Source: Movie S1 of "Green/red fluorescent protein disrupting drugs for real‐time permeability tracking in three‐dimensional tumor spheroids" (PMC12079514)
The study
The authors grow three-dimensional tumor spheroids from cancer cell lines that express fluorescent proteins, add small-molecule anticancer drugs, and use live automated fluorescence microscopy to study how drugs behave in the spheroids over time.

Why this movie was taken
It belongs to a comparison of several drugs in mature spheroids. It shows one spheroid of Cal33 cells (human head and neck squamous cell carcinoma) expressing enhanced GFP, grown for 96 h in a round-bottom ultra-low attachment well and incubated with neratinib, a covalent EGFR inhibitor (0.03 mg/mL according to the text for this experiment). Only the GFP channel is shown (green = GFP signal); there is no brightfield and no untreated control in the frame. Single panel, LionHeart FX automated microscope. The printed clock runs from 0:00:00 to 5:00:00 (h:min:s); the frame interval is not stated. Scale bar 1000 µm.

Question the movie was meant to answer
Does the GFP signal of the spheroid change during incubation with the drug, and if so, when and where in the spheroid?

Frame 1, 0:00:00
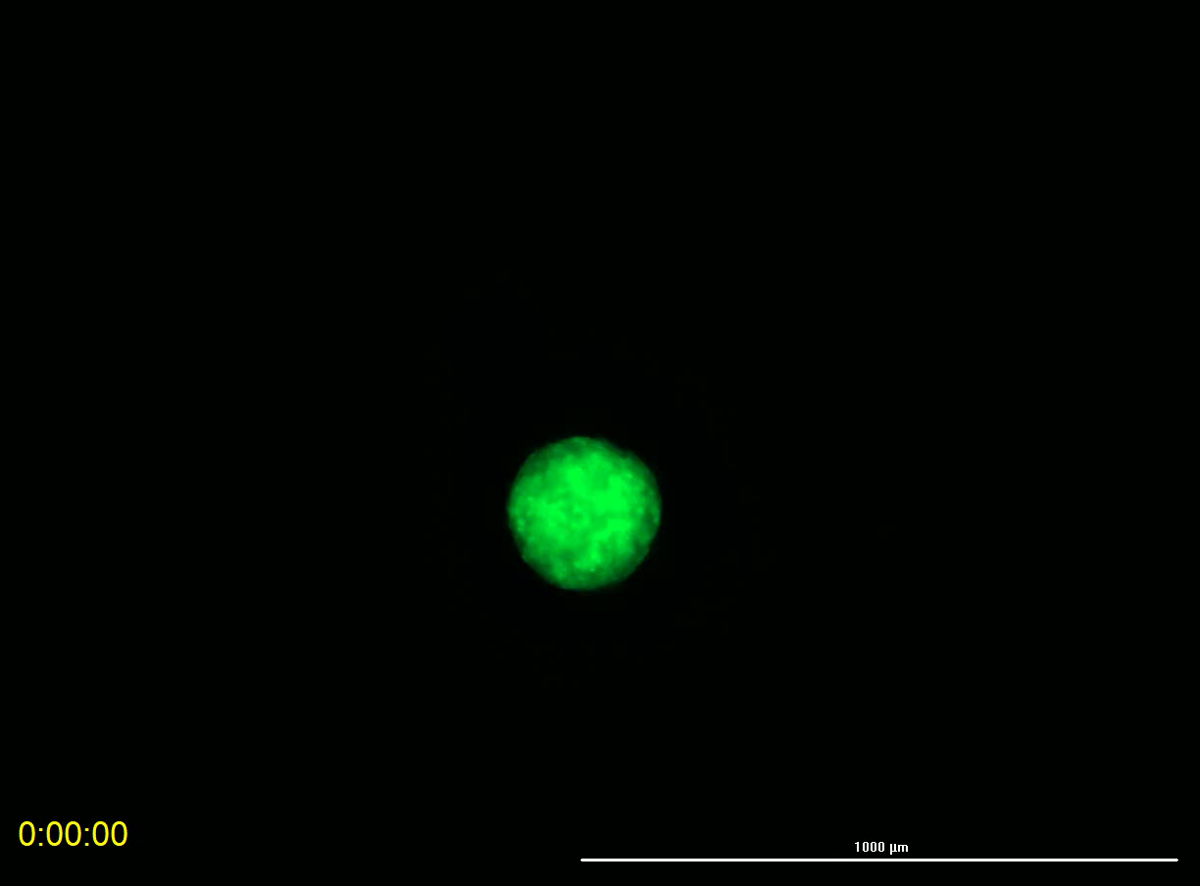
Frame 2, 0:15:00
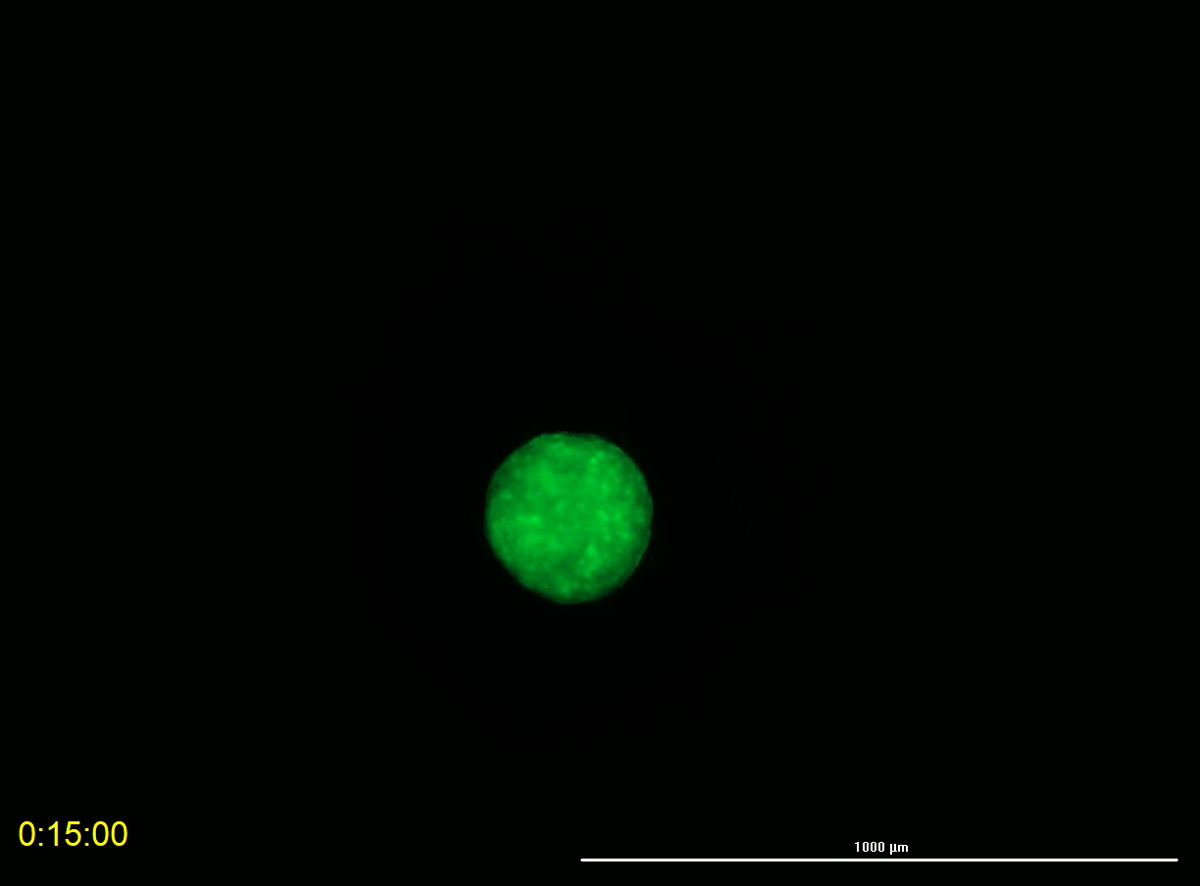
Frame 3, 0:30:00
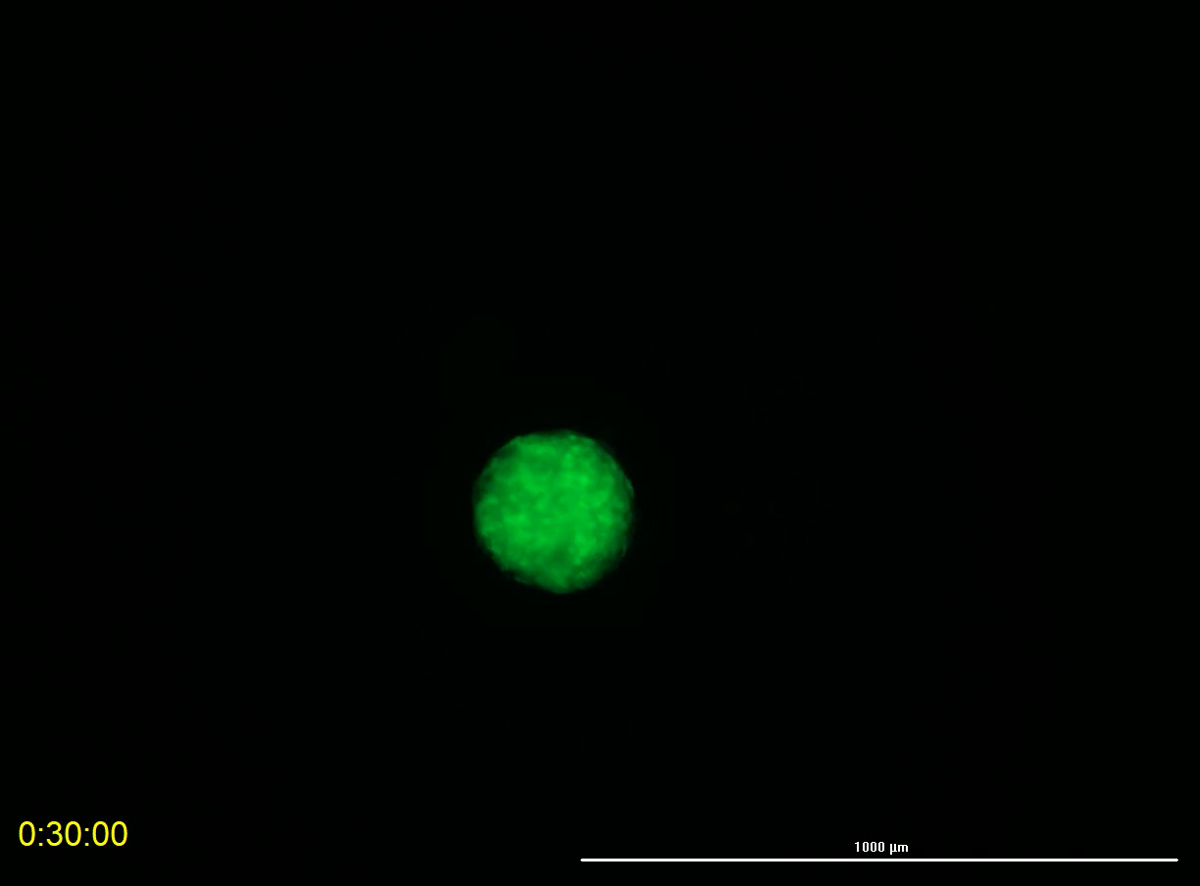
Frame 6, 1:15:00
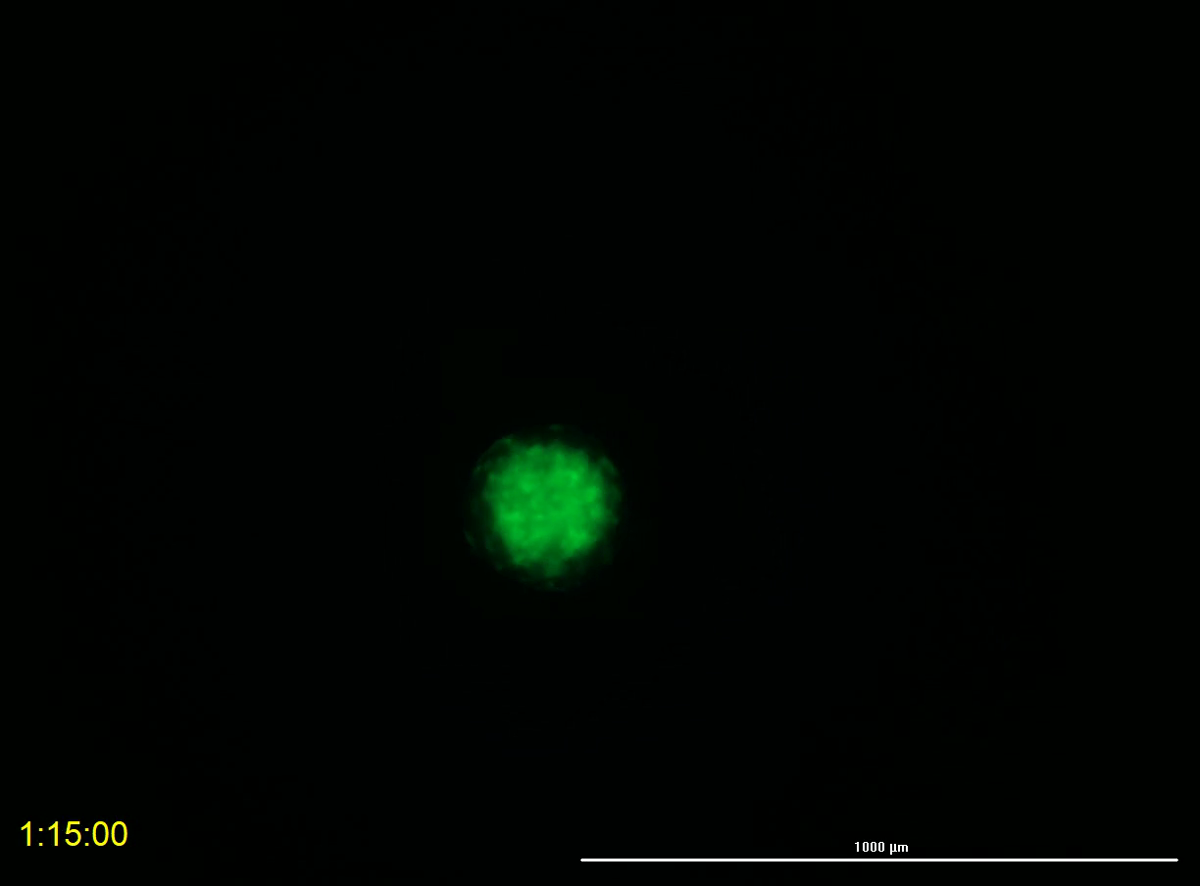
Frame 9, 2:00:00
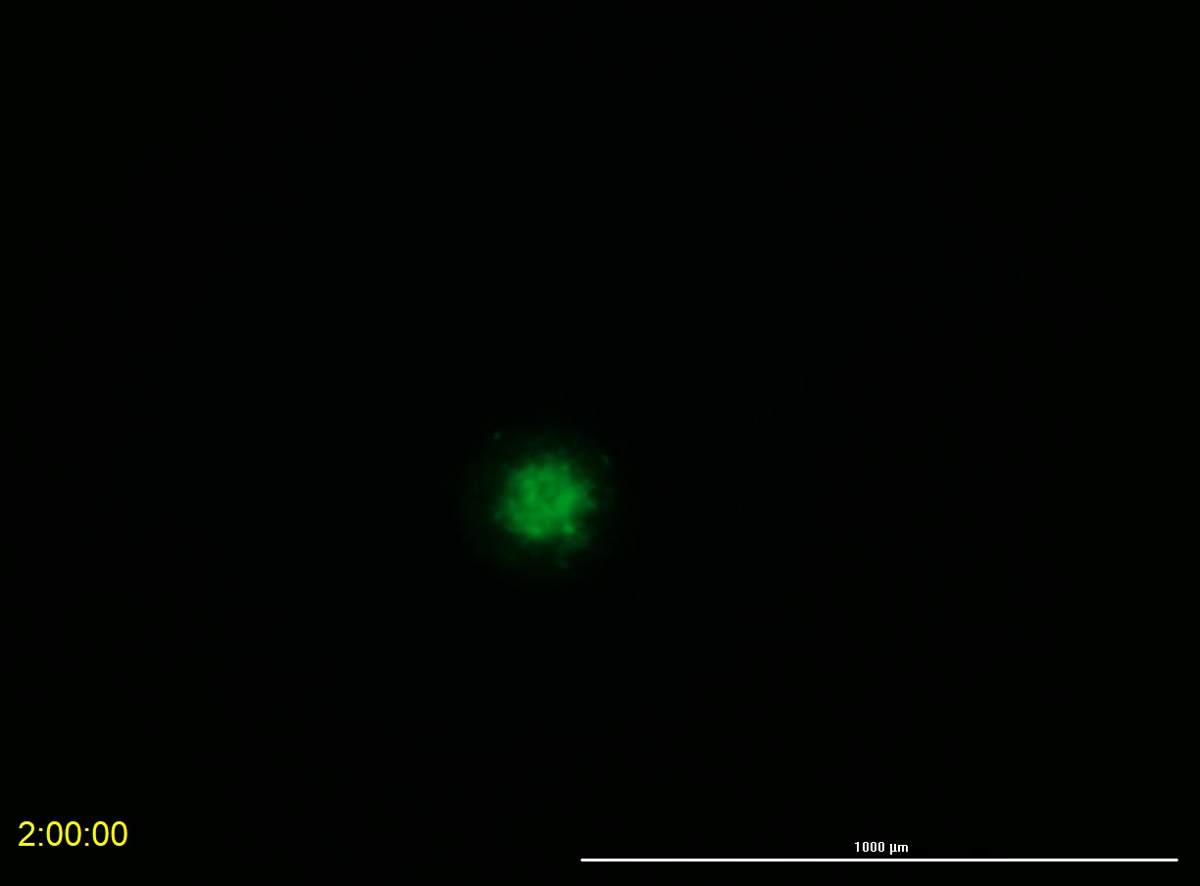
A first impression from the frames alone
Scattered surface cells outlast the cells just beneath them, so the loss is not strictly outside-in. Seen: from about 0:30 to 1:45, dim gaps open under the edge while separate faint cells stay lit at nearly the old outline. Several look drawn out along the surface. One on the lower-left flank keeps about the same relative place from 1:15 to 1:45, after the tissue inside it has darkened; two remnants near the top last to 2:00. Simple exposure order predicts that surface cells go first. Inference: some surface cells may be a flattened, more tolerant (perhaps squamous-differentiated) state, may pump out or metabolise drug, or may already be dead cells holding fixed GFP. The sub-surface layer may also be unusually vulnerable, for example because it cycles most. The notes record the remnants but treat the pattern as rim-first.

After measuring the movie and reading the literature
A few surface cells go dark late
In one drug-treated tumor spheroid that darkens from the outside in, five of seven bright spots followed at its surface stayed lit roughly 25 to 70 minutes longer than the tissue just beneath them, most likely because individual cells lose their signal at different times.

What could not be tested comes first. There is no 3D imaging, death dye, cell-state marker, untreated movie or second neratinib Cal33 spheroid. The pattern can be checked in one spheroid; its cause cannot.

The pattern is real. Movie S2 shows the same spheroid with brightfield, registered to half a pixel. In frames 6-8 (1:15-1:45), six to ten spots of cell size or a little larger sit 2-16 um inside the tissue edge; loose cells outside show no visible GFP. Of seven spots followed, three are at least twice as bright as the tissue beneath at 1:45, two are about 1.4-1.5 times as bright, and two are not clearly brighter. The five lag by roughly 25-70 minutes. Two last to 2:30. Before 1:15 the effect is weak (2-6% of the perimeter, then 18-22%).

'Not strictly outside-in' holds for single cells only. Median half-loss comes at 0:45-1:00 in the outer 25 um and at 1:45-2:00 at 70-95 um. Order within the outer 25 um is not resolved.

The likeliest explanation is ordinary cell-to-cell variation in the time of loss over a penetration front. Late single spots also occur deeper in this spheroid, and scattered late cells occur in 3 of 3 other treated spheroids, with a surface preference in 0 of 3. Two of seven spots stay level for three frames and then vanish within 15 minutes. That suggests an abrupt event per cell, but the spheroid also moved slightly then.

Several measurements speak against this reading. At 1:45 there were seven spots in the outer 16 um and one deeper in the dark shell, though this excess appears in one of five frames. Relative to frame 3, the outermost 8 um keeps slightly more signal than the next layer at 1:15-1:45; residual glow could cause this and was not tested. One rim spot brightened late, probably through focus or roll. The longest-lived spot began bright, at the 94th percentile. In S2 the top and lower-left spots are not detectable at 1:45. A special surface state is therefore possible but weakly supported, and embedded dead cells are not excluded.

The paper reports a controlled shrinking ring and circle-averaged profiles, which would hide these cells; I found no mention of them. The nearest paper opened, PMC5460247, concerns whole-layer, matrix-dependent survival over weeks. What is left as new is small: in this spheroid, averaged radial profiles mix drug penetration with variation between cells.

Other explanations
1. Surface-specific tolerant state (squamous/flattened, efflux), about 8%. For: surface excess in 1 of 5 frames; flattened lower-left cell; slight relative retention of the outermost bin. Against: 0 of 3 other spheroids; similar spot density at 0-16 and 16-32 um in the other 4 frames; at least 2 of 4 clear survivors are round; most of the rim goes early. No marker.
2. Already dead cells or debris holding GFP, about 8%. Against: spots lie inside the brightfield edge and loose cells outside show no visible GFP; spots later go dark. A dead cell embedded in the surface cannot be excluded.
3. Optics only (core glow, projection, focus, codec), about 6%. Against: spots move with the body; the gap is darker though its line of sight crosses more tissue (geometry). Mixed: in S2 at frame 8 the upper-left and upper-right spots show green excess (9.5, 11.1) but the top and lower-left do not (0.0, 0.6), so S2 confirms only part of them. Focus or roll probably contributes at frames 11-12 (r 0.42).
4. A more vulnerable sub-surface layer, about 3%. Absolute medians show no dip, but values relative to frame 3 show a small one at 8-25 um in frames 6-8, so it is not ruled out.

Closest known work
Nearest opened: PMC5460247 (passages read): outer HER2+ cells next to basement membrane survive lapatinib over weeks in vivo; it also cites Muranen 2012 (not opened) for matrix-attached outer spheroid cells surviving PI3K/mTOR inhibition. Same: outermost cells outlast those inside under a kinase inhibitor. Differs: a whole layer, matrix contact, adaptive survival over days; here a handful of spots in a matrix-free well, lost within 2.5-3 h.
PMC12079514 (source, opened): mean outside-in loss, no surface remnants.
PMC8795446 (opened, passages): spheroid death imaging; nothing on surface remnants there.
PMC6303304 (abstract only): cell-to-cell variation in time of apoptosis.
PMC2409601 (abstract only): involucrin in hypoxic HNSCC cells, which does not favour a differentiated rim.
Left as new: only that late single cells at the rim interrupt this published shrinking-ring pattern in one spheroid.

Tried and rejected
Debris outside the body: rejected with the S2 outline. Brighter-to-begin-with cells: no consistent excess over 7 spots (9th-94th percentile), but not excluded for the upper-left (94th) and top (79th) spots. Bleaching: untreated and DMSO rows stay lit. Vulnerable sub-surface layer: no dip in absolute medians, a small one in relative values; unlikely but not rejected. S7 layer analysis used an outline that shrank with the signal (398 to 286 um), so its depth values are discarded. Detection bias: injected spots recovered at 95-100%, but injection does not model scattering. Tangential elongation: biased by the narrow search band, so not used as evidence for a cell state. A check's intensity box missed the spheroid and was not used.

